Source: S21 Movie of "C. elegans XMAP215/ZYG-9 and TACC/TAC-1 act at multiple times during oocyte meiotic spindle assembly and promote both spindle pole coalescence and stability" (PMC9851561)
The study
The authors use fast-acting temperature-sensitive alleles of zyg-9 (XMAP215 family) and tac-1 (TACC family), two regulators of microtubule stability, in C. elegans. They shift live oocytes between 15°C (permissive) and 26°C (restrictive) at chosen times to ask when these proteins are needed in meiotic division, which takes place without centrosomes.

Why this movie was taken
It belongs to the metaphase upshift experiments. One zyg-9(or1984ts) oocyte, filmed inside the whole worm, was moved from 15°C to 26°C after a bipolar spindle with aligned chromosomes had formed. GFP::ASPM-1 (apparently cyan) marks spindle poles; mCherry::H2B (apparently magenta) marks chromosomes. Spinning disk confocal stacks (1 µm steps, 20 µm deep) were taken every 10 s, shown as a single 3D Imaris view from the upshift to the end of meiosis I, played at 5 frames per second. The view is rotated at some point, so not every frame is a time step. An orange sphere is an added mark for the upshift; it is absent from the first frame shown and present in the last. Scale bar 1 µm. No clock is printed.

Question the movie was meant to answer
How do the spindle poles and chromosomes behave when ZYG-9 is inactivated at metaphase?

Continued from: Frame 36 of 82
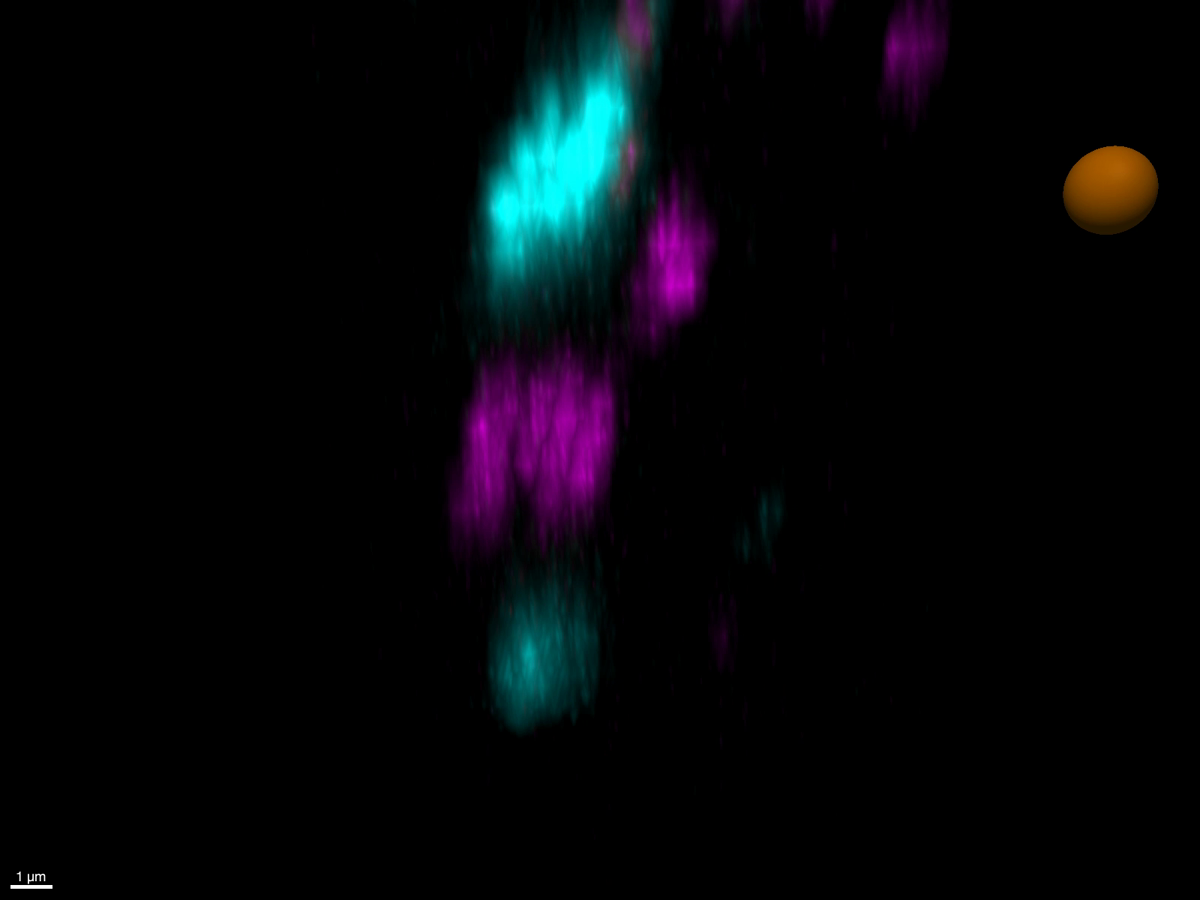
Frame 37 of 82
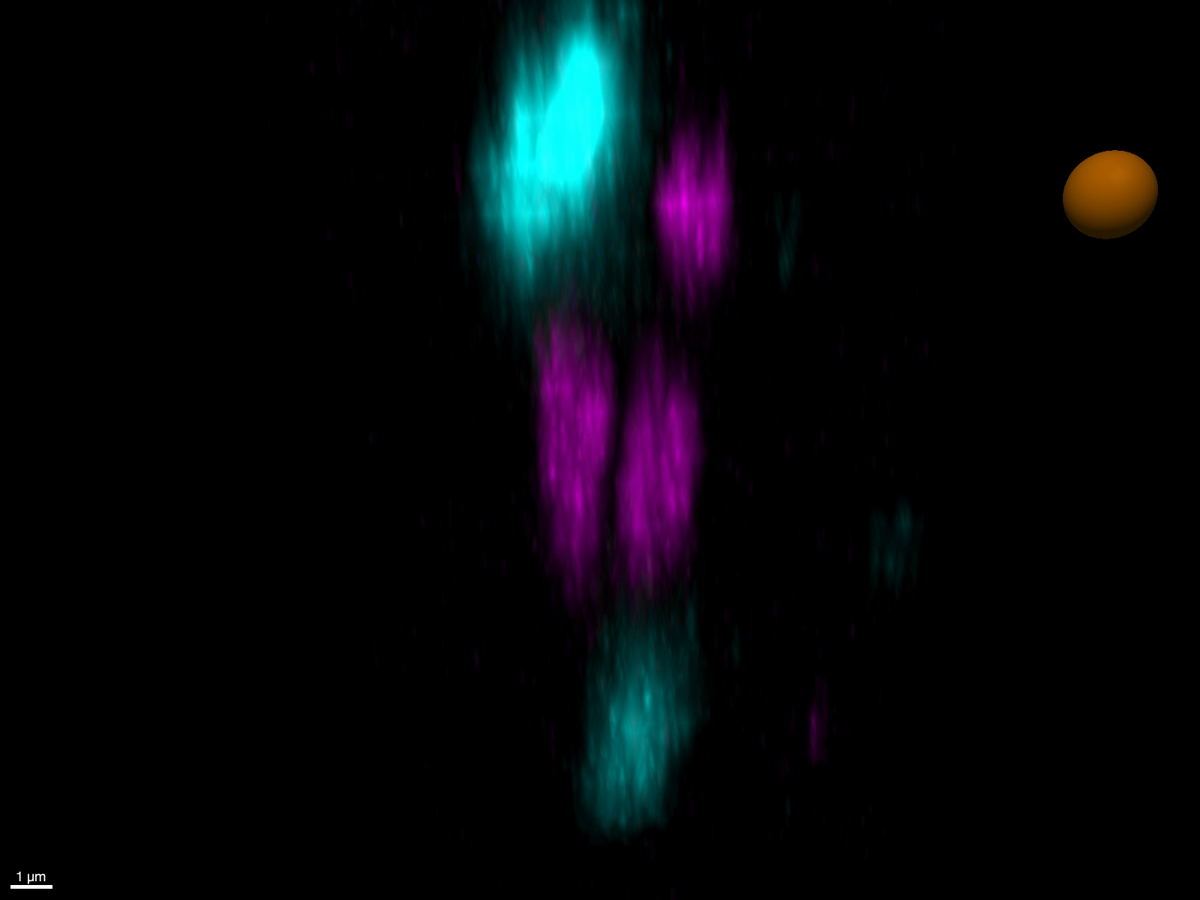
The oocyte keeps a bipolar metaphase spindle, and its stronger pole looks more focused again. In a single step, probably 10 s, that pole's ASPM-1 goes from the broad, ridged band back to one dense core with a dimmer lobe beside it. Such a quick reversal weakens the earlier reading of lost focus; the pole more likely turned its broad side into view and then away, although brief rearrangement of its microtubules remains possible.

The poles return to about 14 µm apart while the bivalents lengthen too, undoing the last change. Because outside H2B also shifts or leaves view, tilt explains this better than spindle elongation.

The central group now forms two parallel bodies, probably overlapping bivalents. The gap between them runs along the spindle axis, so it isn't homologs separating toward opposite poles. The outlying bivalent stays beside the stronger pole, about a seventh of the way along the axis, while the central bodies hold the middle. It keeps this place although the view of the spindle has just changed, which favours true misalignment over a trick of tilt.

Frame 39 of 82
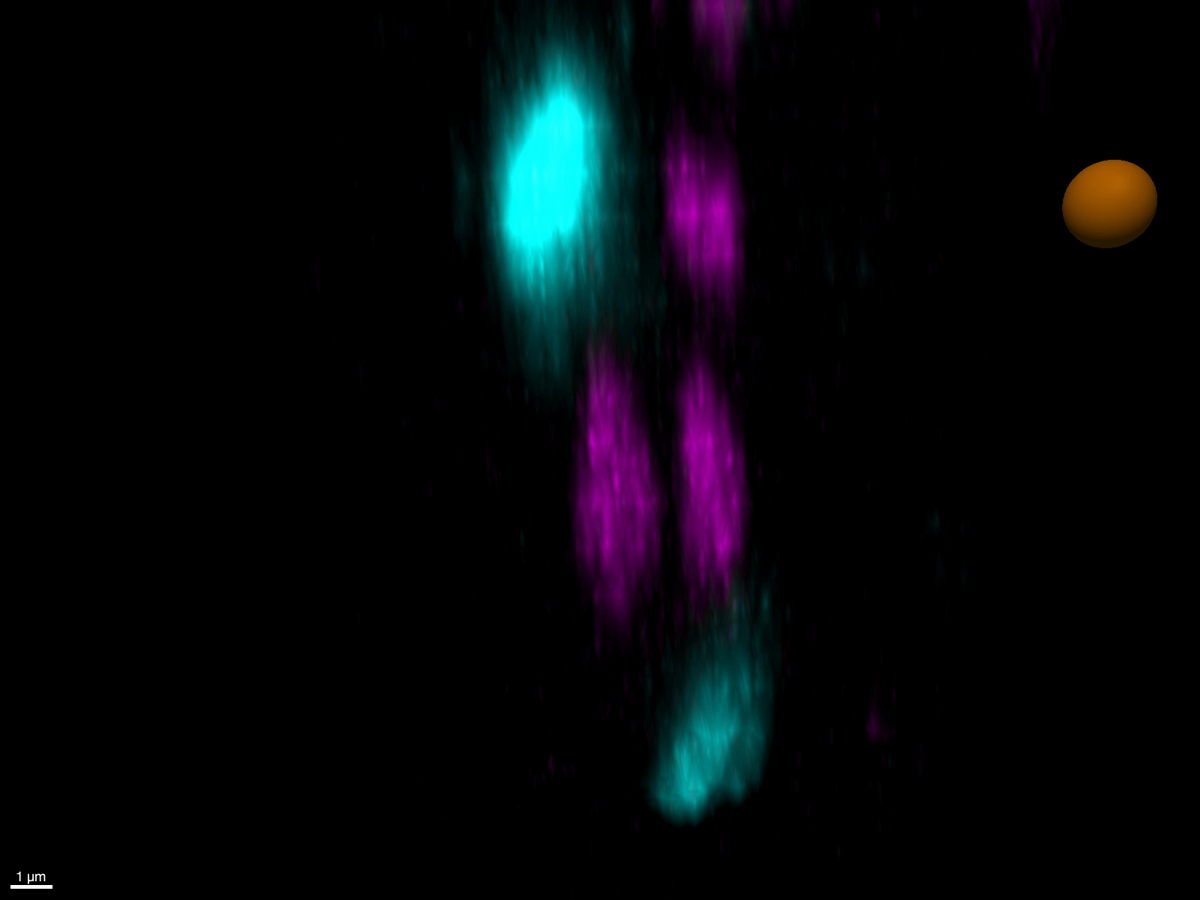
The oocyte keeps its bipolar metaphase spindle for probably another 20 s, and neither pole is visibly coming apart. ASPM-1 at the stronger pole goes from a core with a side lobe, through a slanted bar, to one rounded core with a dim tail toward the chromosomes. Its compactness over successive steps further weakens the idea that ZYG-9 loss has splayed it, though merging lobes and a turning pole would look alike. The weaker pole shortens, then becomes narrow and slanted, a change too brief to call focusing.

The poles go from about 14 to 12.5 and back to 13.5 µm apart in projection. The two central chromosome bodies shorten and lengthen with them, so tilt probably explains this; they remain side by side near the middle, with no homologs moving poleward. The outlying H2B body holds its place close to the stronger pole through both changes, so it is probably a bivalent off the plate. It is shorter than the central bodies, each of which may contain overlapping bivalents. The lateral ASPM-1 patch has nearly vanished.

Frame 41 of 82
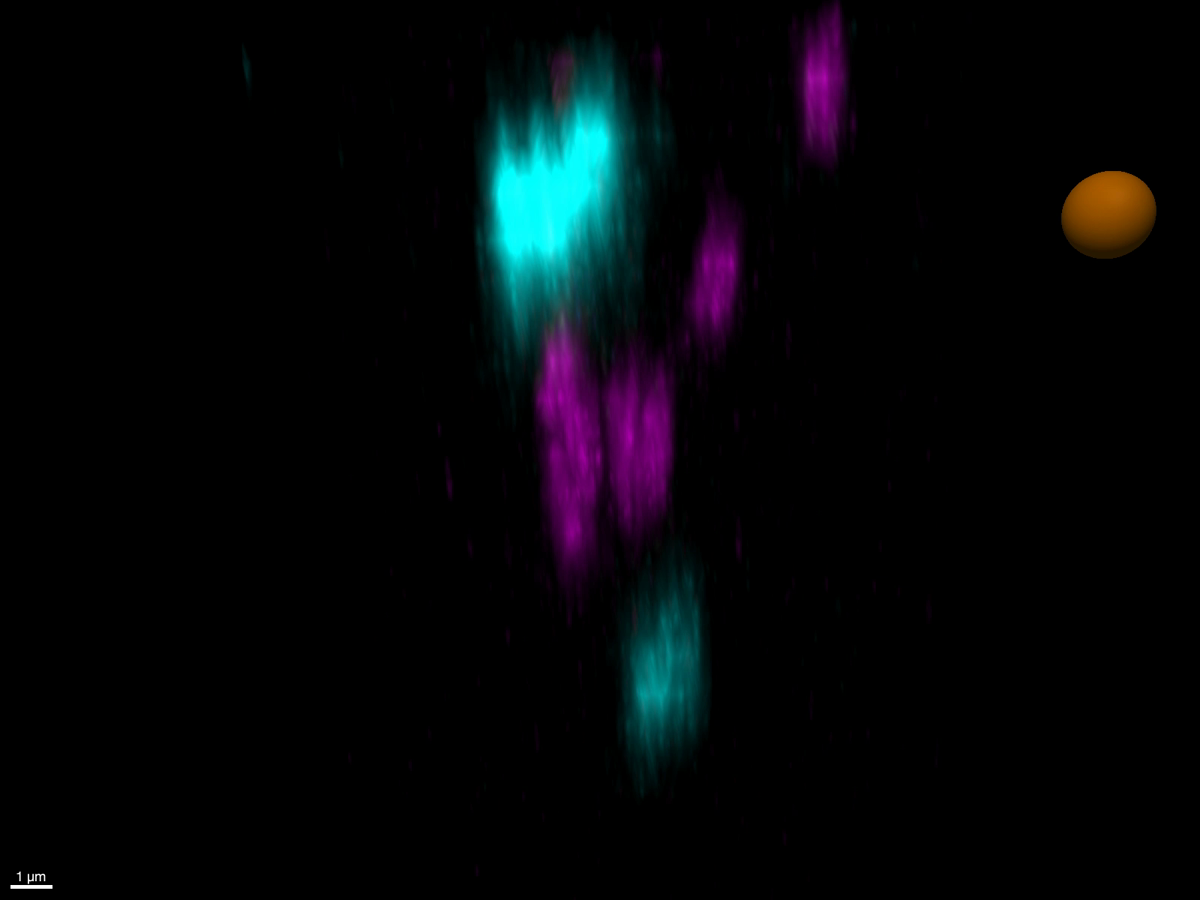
The oocyte keeps its spindle bipolar and in metaphase over what is probably another 20 s, and its outlying chromosome moves somewhat nearer the main group. It goes from about an eighth to a quarter of the way along the axis from the stronger pole, and its centre from about 6 to 4 µm from the group. The poles also come closer in projection, from about 13.5 to 11.5 µm, as outside H2B shifts. Tilt could account for some of the approach, or the bivalent may be making a partial move toward the equator. Either way it has not joined the plate.

The stronger pole's ASPM-1 spreads again from one core into a broad, slanted band with a notched outer edge. It did the same when the poles last drew together in projection, so a broad pole turning into view remains likelier than splaying as ZYG-9 fails.

The central bodies briefly open into three or four parallel ridges, supporting the idea that each contains overlapping bivalents. Because the ridges lie side by side, with none moving poleward, they don't indicate anaphase.

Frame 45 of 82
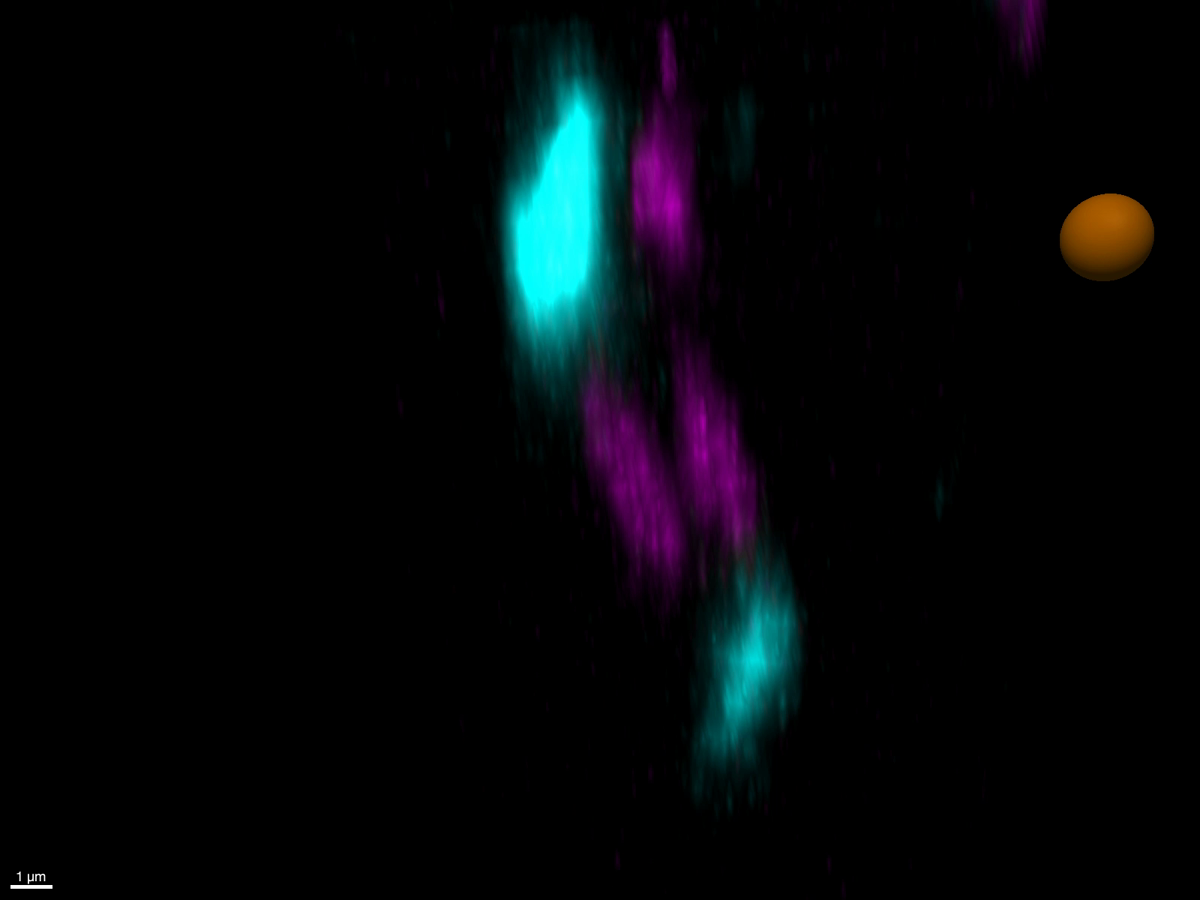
The oocyte still holds a bipolar metaphase spindle after probably another 40 s, but its outlying chromosome moves back toward the stronger pole. Over one step their centres go from about 4 to 6 µm from the main group, then to nearly 7 µm, bringing the outlier level with that pole. The approach in my last note therefore wasn't lasting congression.

The poles stay about 11–12 µm apart in projection, and the main group stays near the middle, so simple tilt explains this poorly. Even allowing for twofold depth stretch, the outlier lies only about a fifth of the way along the axis, well off the equator. Control bivalents, by contrast, stay constrained at the spindle centre without oscillating [PMC10329006]. An outlier that moves in and out suggests unbalanced forces on it, as ZYG-9 loss could cause, although worm movement still adds uncertainty. It briefly shows two side-by-side ridges, perhaps a bivalent's broad face or two overlapping bivalents, not homologs moving poleward.

The stronger pole's notched ASPM-1 band becomes one slanted, compact mass again, so splaying gains no support. The axis and central bivalents tilt together, suggesting they remain mechanically linked.

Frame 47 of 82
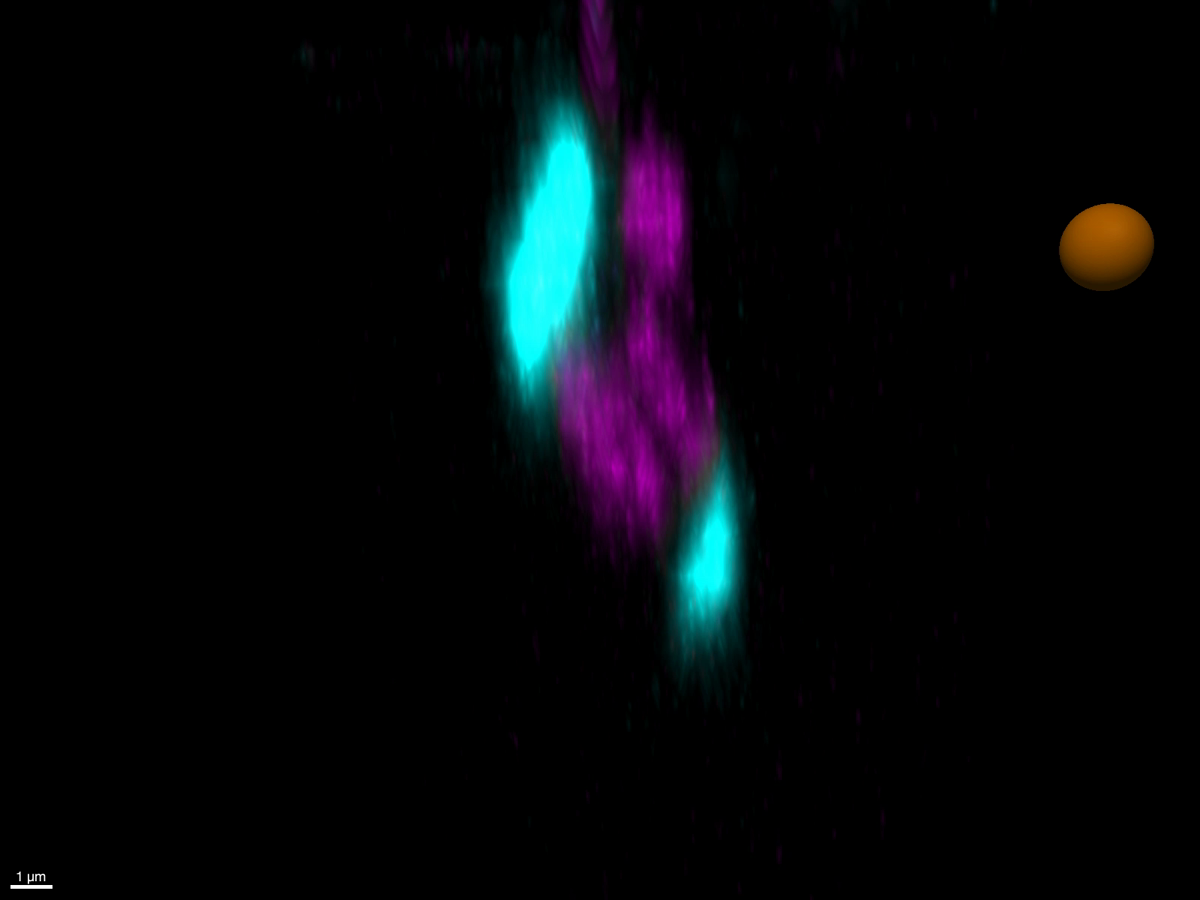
The oocyte may be shortening its spindle, still in bipolar metaphase. Over two steps, probably 20 s, the poles come from about 11 to 9 and then 8 µm apart in projection, most of it in the first step. Wild-type *C. elegans* oocytes shorten this spindle before anaphase, and failing microtubule support without ZYG-9 could also shrink it. Tilt remains a strong alternative, because the poles looked even closer at upshift and another outside H2B body enters view.

The weaker pole's ASPM-1 contracts from a diffuse patch into a small, brighter core over both steps. That could be tighter focusing or signal stacking in depth, and it gives no support to pole splaying.

The main bivalents stay near the middle between the poles. The outlier is still level with the stronger pole, so it remains misaligned, but its gap to the group closes to about 5 µm and faint H2B signal begins to bridge it. The central ridges crowd side by side, with no homologs moving poleward.

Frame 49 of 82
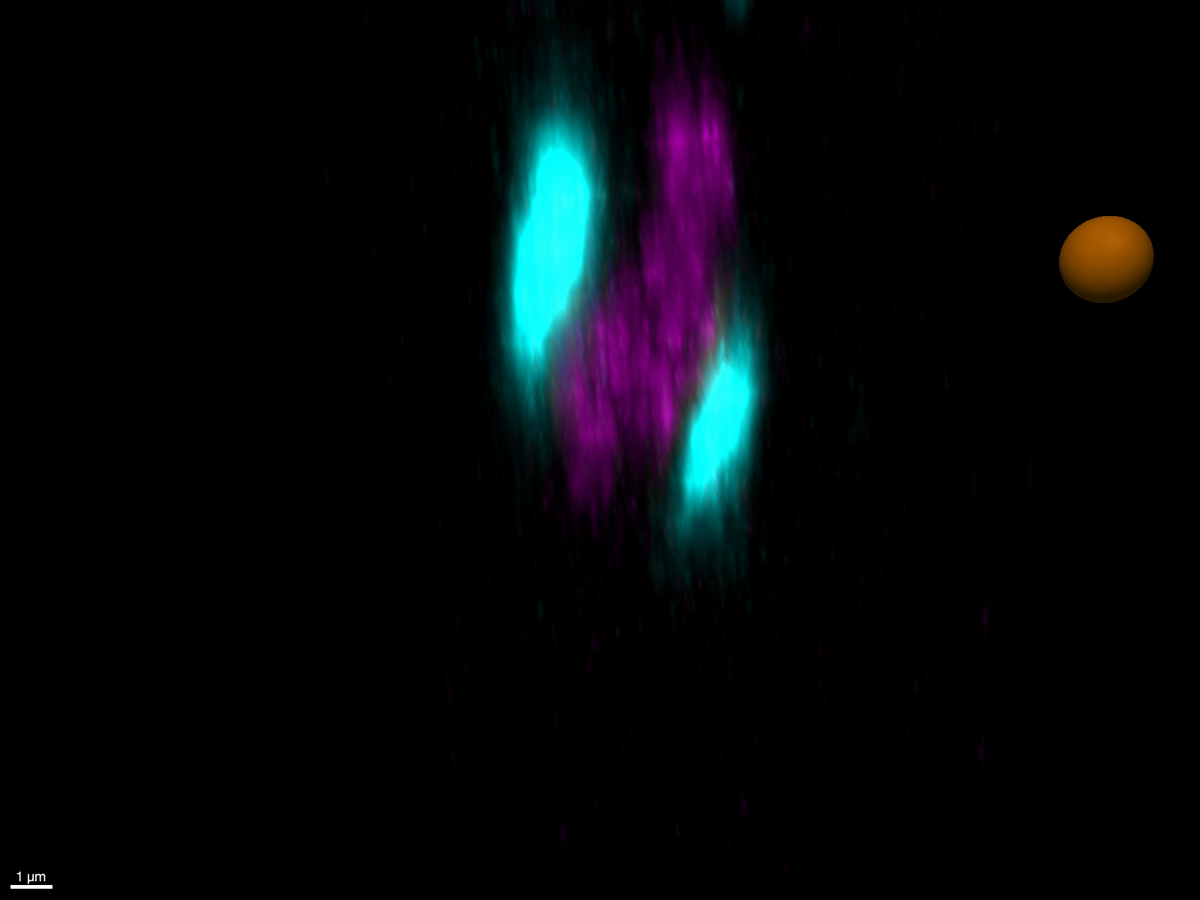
The oocyte's spindle is swinging out of the imaging depth and probably shortening, with two poles still intact after about another 20 s, and its outlying bivalent is being drawn into the plate. The ASPM-1 masses go from about 8 to 7 to 5.7 µm apart. Wild-type *C. elegans* oocytes shorten and rotate this spindle before anaphase, so ZYG-9 loss need not be the cause. Nearly all the change lies along the direction in which every body looks stretched, so rotation accounts for much of it.

H2B now forms an almost continuous sheet between the flanking poles, with the former outlier as its outer end. The stronger pole has slid past this bivalent toward the rest of the sheet, rather than carrying it along as a rigid turn would. It may therefore be reaching the equator late, as the spindle shortens, although depth stretch keeps its exact place uncertain. The chromosomes' length no longer follows the pole-to-pole axis and owes much to that stretch.

The weaker pole's ASPM-1 grows into a larger, brighter core that still looks compact, arguing against pole collapse. The sheet's free end briefly shows two prongs, too limited to call homolog separation.

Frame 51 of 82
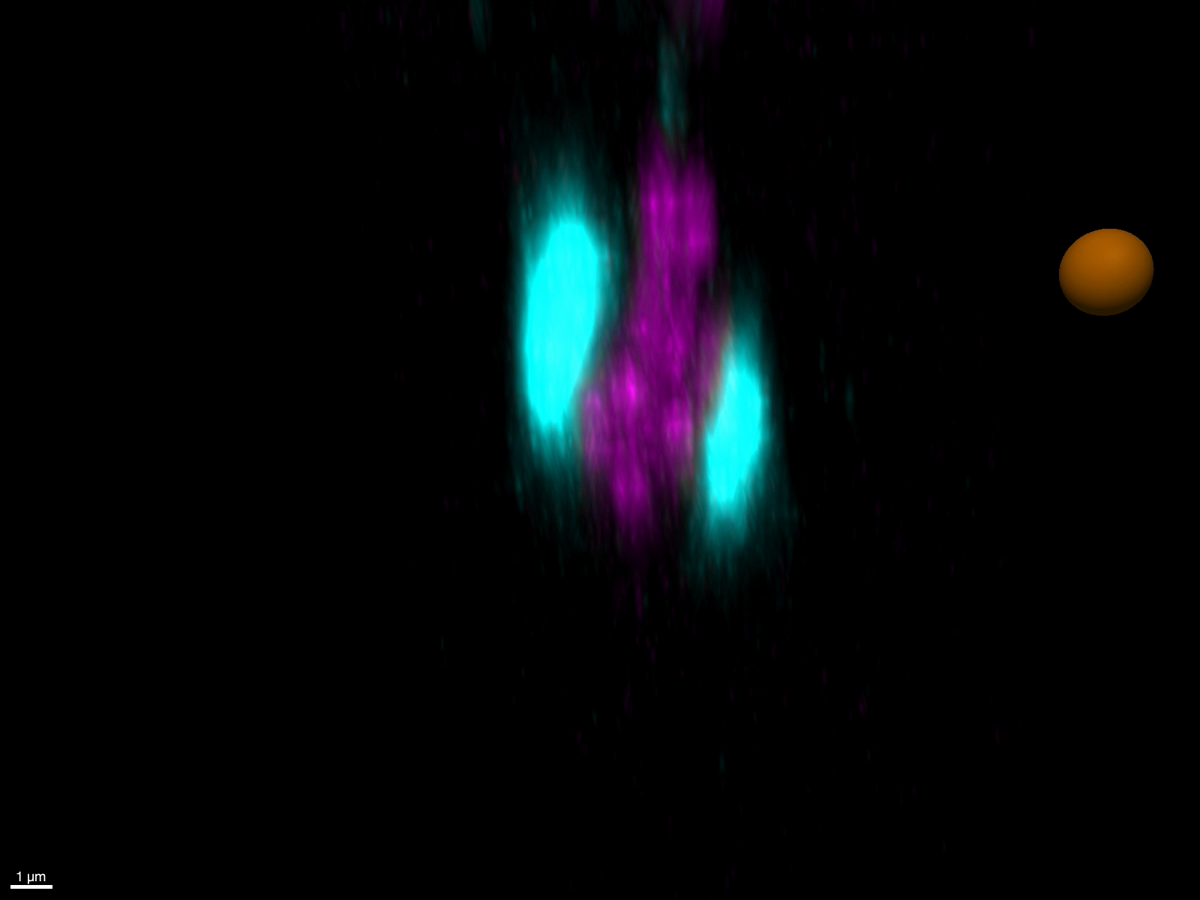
The oocyte's spindle is still reorienting, and its two ASPM-1 poles now flank the chromosomes as a short bipolar assembly after probably another 20 s. The poles come from about 5.7 to 4.4 µm apart, then back to about 5 µm, so rapid shortening has slowed or stopped. Across the direction of depth stretch they stay about 3.5–4 µm apart; nearly all the change lies along it, which points to rotation more than contraction. The small rebound could be worm movement.

Both poles remain compact and close against the H2B sheet, so ZYG-9 loss has still not visibly splayed them or broken bipolarity. The former outlier is now continuous with that sheet. If depth is stretched about twofold, it lies near the middle of the spindle axis, so this bivalent has probably congressed late rather than never having been misaligned. Brighter H2B ridges lie toward either pole near the sheet's free end. They could be neighbouring bivalents or homologs starting to part, but with H2B filling the space between them, anaphase isn't established. The faint ASPM-1 streak beyond the plate is too weak to call a pole.

